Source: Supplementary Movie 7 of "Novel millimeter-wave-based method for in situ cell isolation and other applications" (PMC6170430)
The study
The authors built a microscope attachment that uses 94 GHz millimeter waves to heat a small spot of an adherent cell culture for a few seconds, so that cells in the spot can be removed by a media change. They test uses of the device and how cultured cells respond to brief heating.

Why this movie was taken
It tests the device as a way to make the cell-free area for a wound healing assay, instead of scratching or inserts. The culture is a confluent layer of A549 human lung carcinoma cells; no fluorescent marker is mentioned. Before filming, a spot was cleared by local heating and washout; the red circle marks this initial cell-free area. Single panel, transmitted light (exact mode not stated for this movie), 10x objective, ibidi chambered coverslip. The dotted lines are a 500 µm grid; for this type of grid the paper gives one dot every 20 µm. The printed clock, read as hours:minutes, runs from 00:00 to 16:15, about 15 min per frame.

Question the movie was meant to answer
What do the cells around the cleared area do over the following hours, and does the size or shape of the area change?

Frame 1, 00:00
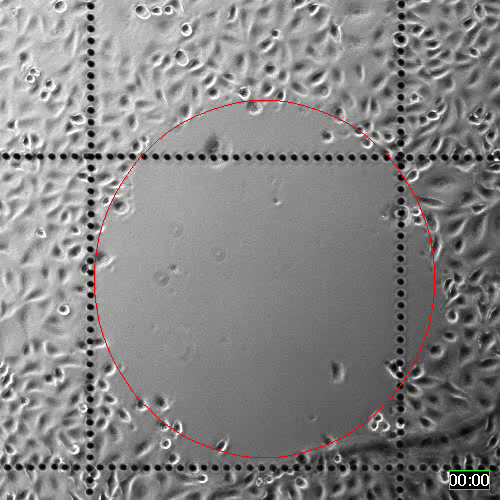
A549 cells are epithelial-like cells from a human lung adenocarcinoma, and in this sheet they adhere to the substrate through integrins and to each other through fairly weak junctions. In a crowded layer, neighbours restrain one another's movement. Removing some of them gives the border cells a free edge, and in other epithelial wounds such cells extend Rac- and actin-driven lamellipodia, pull on new adhesions and draw followers behind them. The experiment asks whether cells beside a heat-cleared gap can do the same, since those at the margin may have had a sublethal dose of heat. Division could also help fill the space, although A549 cells typically take about a day to double, so early closure would have to come mostly from movement and spreading.

At this moment the wound is fresh and open. By the 500 µm grid it spans roughly 550 by 575 µm, with only a few isolated cells or remnants inside. Flattened, polygonal to elongated cells surround it closely, and the margin follows the circle without broad protrusions into the gap. Several border cells are compact or rounded and bright-rimmed; they may be heat-stressed or partly detached, but similar round cells lie far from the wound, where some are probably dividing. A single frame cannot separate these.

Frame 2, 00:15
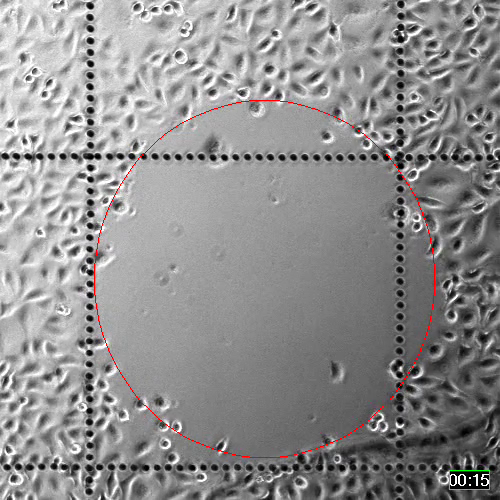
The wound edge has not begun to advance: after 15 minutes the margin still follows the initial outline, and no broad lamellipodia enter the gap. This is unsurprising, because border cells must first polarise their actin and build new adhesions, and A549 cells typically crawl only a few micrometres in this time. Any slowing from sublethal heat cannot yet be judged.

The clearest activity is proliferation in the surrounding sheet. Above the wound, a rounded cell has become two closely apposed cells, and farther up and to the left a large oval cell now appears as a pair, both consistent with cytokinesis. This supports the earlier suggestion that some distant round cells were mitotic. One round cell left of the wound has turned irregular and knobbly, through either blebbing death or late division.

At the lower right margin, an angular cell or cluster just inside the gap has become more compact, probably by retracting its attachments, with no net movement inward.

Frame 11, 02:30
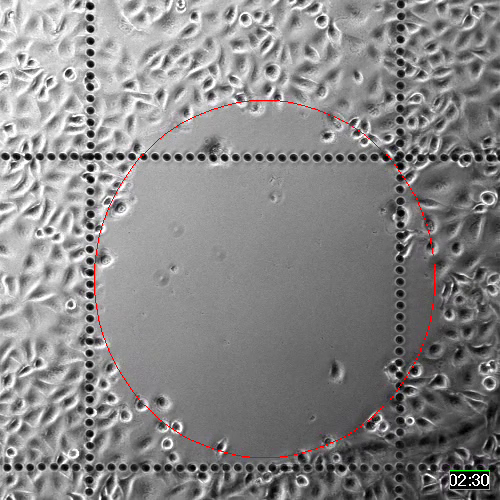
The cleared area stays open at 02:30, with no coordinated advance, but individual A549 cells beside it can clearly move. At the right margin, two closely paired round cells just inside the gap, probably new daughters, flatten and elongate by 01:30, ending up roughly 35 µm from their starting point and slightly deeper in the gap. Daughters normally rebuild integrin adhesions after mitosis, so this looks like post-mitotic spreading onto free substrate, which shows that the heated surface still supports attachment there.

Most of the compact cells along the rim and the few inside the gap keep their place, while cells farther out shift, round up and flatten. They need not all be heat-killed: beside the pair, one compact rim cell pushes a thin veil about 25 µm into the gap between 01:30 and 02:00, while its body stays still. This is probably an actin-driven lamella, so at least some of these cells are alive but not yet polarised for crawling. Others may be damaged and may obstruct healthy cells behind them.

The sheet keeps proliferating: well to the right of the gap, a round cell splits into two between 00:30 and 01:00, and its daughters then lose their round shape.

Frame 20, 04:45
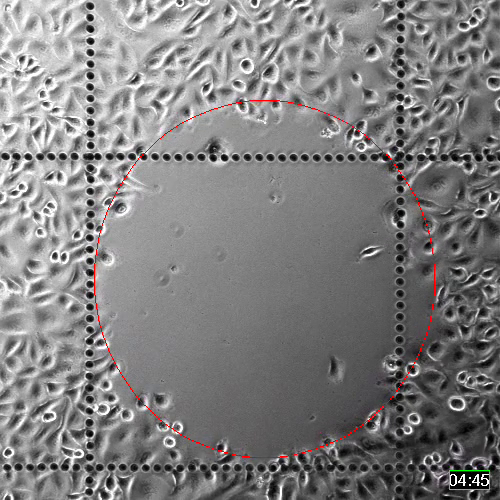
The wound is beginning to be invaded, but by individual A549 cells rather than by a coherent sheet. On the right, one of the elongated cells noted earlier, probably a post-mitotic daughter, leaves the margin and crawls about 60 µm inward. It moves at roughly 25-30 µm per hour as a narrow spindle without contact to the sheet, so the heated substrate supports traction as well as attachment. At the upper left, border cells now send thin, tapered protrusions about 50 µm into the gap, beside a compact cell that stays put. These probably rest on actin-driven extension and new integrin adhesions, and such cells may become leaders.

Elsewhere the margin hardly advances. A rounded cell just inside the upper right edge shrivels into granular fragments, consistent with delayed death from heating, although loss of attachment could also kill it. Near the lower right, a tightly paired cell at 03:00 starts flattening by 03:30, consistent with another division.

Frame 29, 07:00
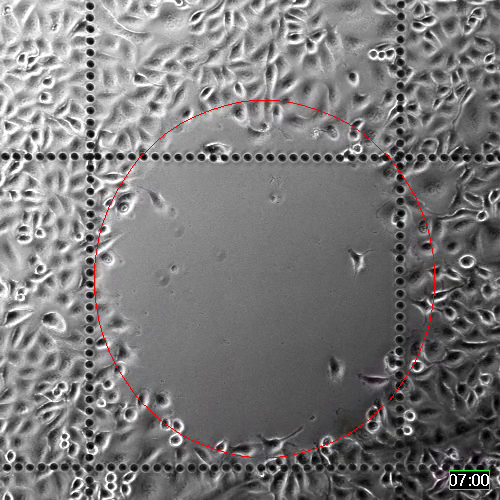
The wound margin is now becoming active at many points, so the A549 cells have probably passed the lag needed to polarise and build new adhesions. At the upper left, the tapered protrusions prove to be the start of migration: a cell body follows them into the gap by 06:00, with a broad leading lamella and a thin tail still reaching back to the margin. Its front advances about 40 µm in just over two hours, and neighbours do not yet follow as a sheet. Border cells along the top and lower left also spread inward, and elongated or branched cells reach in from the bottom and lower right margins from about 05:30.

The isolated spindle cell on the right slows to roughly 10-12 µm per hour and becomes three-pointed, probably because competing protrusions weaken its polarity. Inside the upper left edge, a border cell slides forward past the stationary compact cell from about 06:30, touching it, so a motionless neighbour slows the border cells there without blocking them. Left of the wound, a round pair flattens by 05:30, consistent with completed division.

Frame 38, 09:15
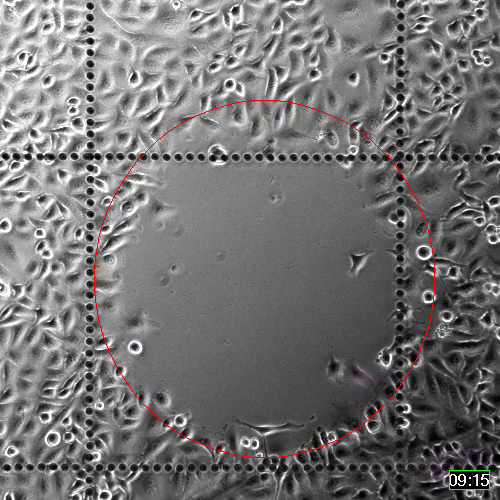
The A549 cells are now moving in from most of the margin, and followers begin to back the pioneers. At the upper left, border cells elongate side by side, pointing into the gap. The leader ahead of them advances little and flattens into a fan, perhaps because broader spreading and adhesion slow it. At the bottom, the branched cell moves about 25-30 µm inward and stretches into a T: a front roughly 100 µm wide, parallel to the edge, with a thin tail still anchored at the margin, probably held back by adhesion there. The isolated three-pointed cell on the right makes almost no net progress.

Division now also adds cells within the gap. Just behind the T-shaped cell, an oval cell at 09:00 is a pair by 09:15, consistent with cytokinesis. A cell that had spread in from the lower left rounds up, as do two at the right margin, probably entering mitosis, although detachment remains possible. The centre is still empty, so closure is well short of complete.

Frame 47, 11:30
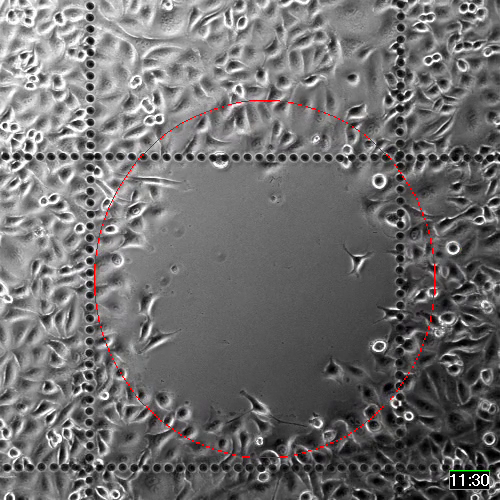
Division and migration are now working together to populate the gap. The rounded A549 cell inside the lower left margin was indeed mitotic: it is a pair by 09:30, and by 10:00 its daughters are elongating. They re-spread into pointed cells, one extending toward the centre, so cells that have entered the gap can divide there and quickly rebuild adhesions. Both round cells at the right margin also become pairs by 09:45-10:00, and the upper pair is already flattening by 10:30.

At the bottom, the T-shaped cell breaks its deadlock. Its anchored tail is gone by about 09:30, its body gathers at the middle of the former front, and by 10:30 it points inward, with its body about 30 µm deeper. The two ends of the old front remain behind it as thin processes along the edge. Rear release, probably through myosin contraction and adhesion turnover, may have freed it, and a newborn daughter spreads up against it from behind.

At the upper left, a spindle cell extends about 35 µm inward, while the fan-shaped leader stalls and followers close up behind it. The isolated three-pointed cell merely remodels its arms.

The compact cell that has sat at the lower right margin since the start becomes smooth and round from about 09:45 without dividing, so prolonged mitosis or injury is possible. The centre remains empty.

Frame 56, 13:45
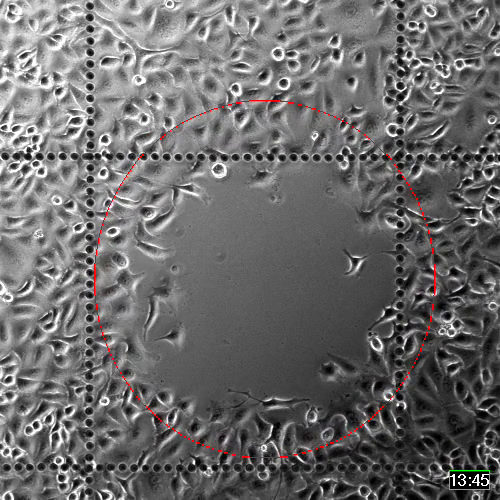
The A549 cells are still invading as a loose stream, and the left side leads, although the foremost cell changes. At the upper left, the spindle cell carries its body about 50 µm inward behind a widening front while a long tail stretches back, and a follower comes up against its side. The fan-shaped leader stays stalled: it narrows into an elongated cell but gains little ground. Just below it, one of the border cells that had followed it extends a wedge-shaped front about 35-40 µm and draws level, so leadership probably depends on which cell is extending and not on a fixed cell type. Flatter cells fill in behind. One pointed daughter at the lower left draws apart from its neighbour and shifts its body about 15-20 µm inward, while its front gains little.

Direction remains unstable in sparsely contacted cells. The bottom cell turns and shifts its body about 25-30 µm along the edge, and its former front thins into a trailing process, so rear release brought little lasting inward progress. The isolated three-pointed cell stays put.

Near the lower right, the persistently round cell elongates without visible division, so it may be re-spreading after injury or failed mitosis. A cell-free core roughly 350 µm wide remains.

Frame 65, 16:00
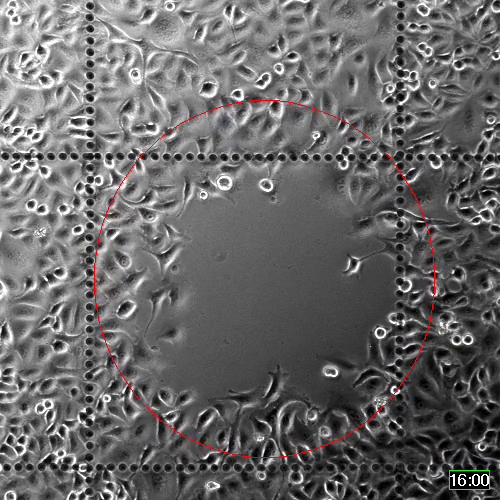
At 16 hours the wound is still open, because A549 cells gain ground in some places and pause to round up in others. At the upper left, the fan-shaped leader itself enters mitosis: it rounds by 14:00, is a pair by 14:30, and its daughters flatten by 15:15, one becoming pointed toward the gap. The front cell thus gives up traction for about an hour and leaves two cells in its place. The follower beside it spreads into a triangle without pushing its front further. The neighbouring spindle rounds up by 15:00, then grows smaller without dividing, so it is probably detaching or dying; the follower that had reached it stays elongated.

At the top of the gap, a flat cell rounds by 15:30, probably entering mitosis. So does the compact cell that has lain inside the lower right of the gap since the start; by 16:00 it is pinching in two, so this cell survived the clearing. The large cell at the top, also inside the cleared area from the start, stays round throughout, perhaps arrested. Near the lower right outline another cell breaks into granular fragments around 14:15, consistent with death.

The bottom cell turns inward and its front reaches about 50 µm deeper, so its sideways movement was not permanent. On the right, a long process now seems to join the isolated cell to the margin, possibly giving it directional contact. The empty core is still roughly 340-370 µm across.

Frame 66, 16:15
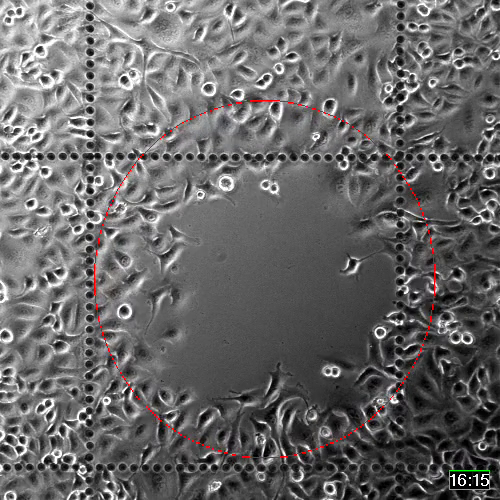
The A549 cells at the front are completing mitosis, which supports the earlier reading that the cells rounding up by 15:30 were dividing. The flat cell at the top of the gap is a close pair by 16:15, about 45 minutes after rounding. At the lower right, the compact cell left inside the gap, already pinching at 16:00, is now two clear round cells, so a cell that stayed in the cleared spot kept its ability to divide. The daughters are still round, so they add cell number now but cover new ground only once they re-spread. An oval cell in the left of the invaded zone and a cell on the initial outline at the upper right round up, probably entering mitosis. The large round cell at the top still does not divide.

At the upper left, a pointed daughter of the divided leader extends its front about 15-20 µm into the gap, probably by actin-driven protrusion, while its body barely moves; a leader's daughter can therefore resume leading within about two hours of division. Behind it, a knobbly, granular cell appears near the initial outline, perhaps blebbing in death.

Over the movie, migration and division shrink the gap to a ragged core roughly 330 µm across, about a third of its first area, without closing it. Without an unheated comparison, any slowing by heat remains unresolved.

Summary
Clearing a spot gave neighbouring A549 cells a free edge. In other epithelial wounds, loss of contact on one side promotes actin protrusion, new integrin adhesion and traction, and these processes probably act here. For the first 2.5 hours the margin stayed largely on its original outline, while cells divided in the surrounding sheet. By 04:45 one cell had crawled away from the right margin and thin protrusions had entered from the upper left. From about 05:30 to 09:15 cells came in from most of the margin as a loose stream, with pioneers ahead and followers behind. From about 09:15 cells also divided inside the gap, where daughters re-spread, so proliferation supplied cells behind and at the moving front. Leadership was temporary: the stalled upper left leader was matched by a follower, divided at 14:30, and one daughter was extending forward by 16:15. By 16:15 a core about 330 µm across was still empty. Compact cells at the rim and in the gap were not all heat-killed, since one spread a lamella by 02:00 and one divided at the end, although a few cells fragmented.

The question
The movie clearly shows that surrounding cells enter the cleared area, and that it shrinks and changes shape. The gap starts nearly round, about 550 by 575 µm (00:00), is hardly altered at 02:30, is invaded from most sides by 09:15, and is ragged by 13:45 and 16:15. Roughly a third of the circled area remains. The left and top fronts advance furthest, about 145-150 µm, the bottom about 130 µm, the right margin about 80 µm and the lower left about 65 µm. No outward enlargement is evident. Why it shrinks is only partly answered: migration and division are both visible, but their shares are not measured, and without an unheated wound any effect of heat is unknown.

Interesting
First, a compact cell left inside the lower right of the gap at 00:00 stays in place, rounds by 15:30, pinches at 16:00 and is a pair at 16:15, while its flat neighbour remains separate. In the paper's movie of heated U2OS cells, most cells in the spot round up and stay round for 16 hours, so this survivor is unusual; it may have received less heat or resettled after washout. Confidence is high for the division, low for its heat history. A temperature-sensitive dye during heating and a viability dye afterwards would test this.

Second, a large cell near the top, also inside the gap from the start, is round from about 08:00 to 16:15 without dividing. It shifts about 45 µm inward once neighbours reach it. It may be arrested in mitosis, polyploid or dead, and carried by those neighbours. I am confident of the prolonged rounding, not its cause; histone-fluorescent protein imaging and a caspase reporter could separate these.

Third, the isolated cell crawls at 25-30 µm per hour by 04:45, then makes only about 10 µm of net progress after 07:00, while many connected cells keep advancing. Neighbour contact may stabilise polarity, although some connected leaders also stall. Confidence is moderate for the stall, low for the explanation from one cell; comparing many isolated and connected cells, with and without cadherin blocking, would test it.

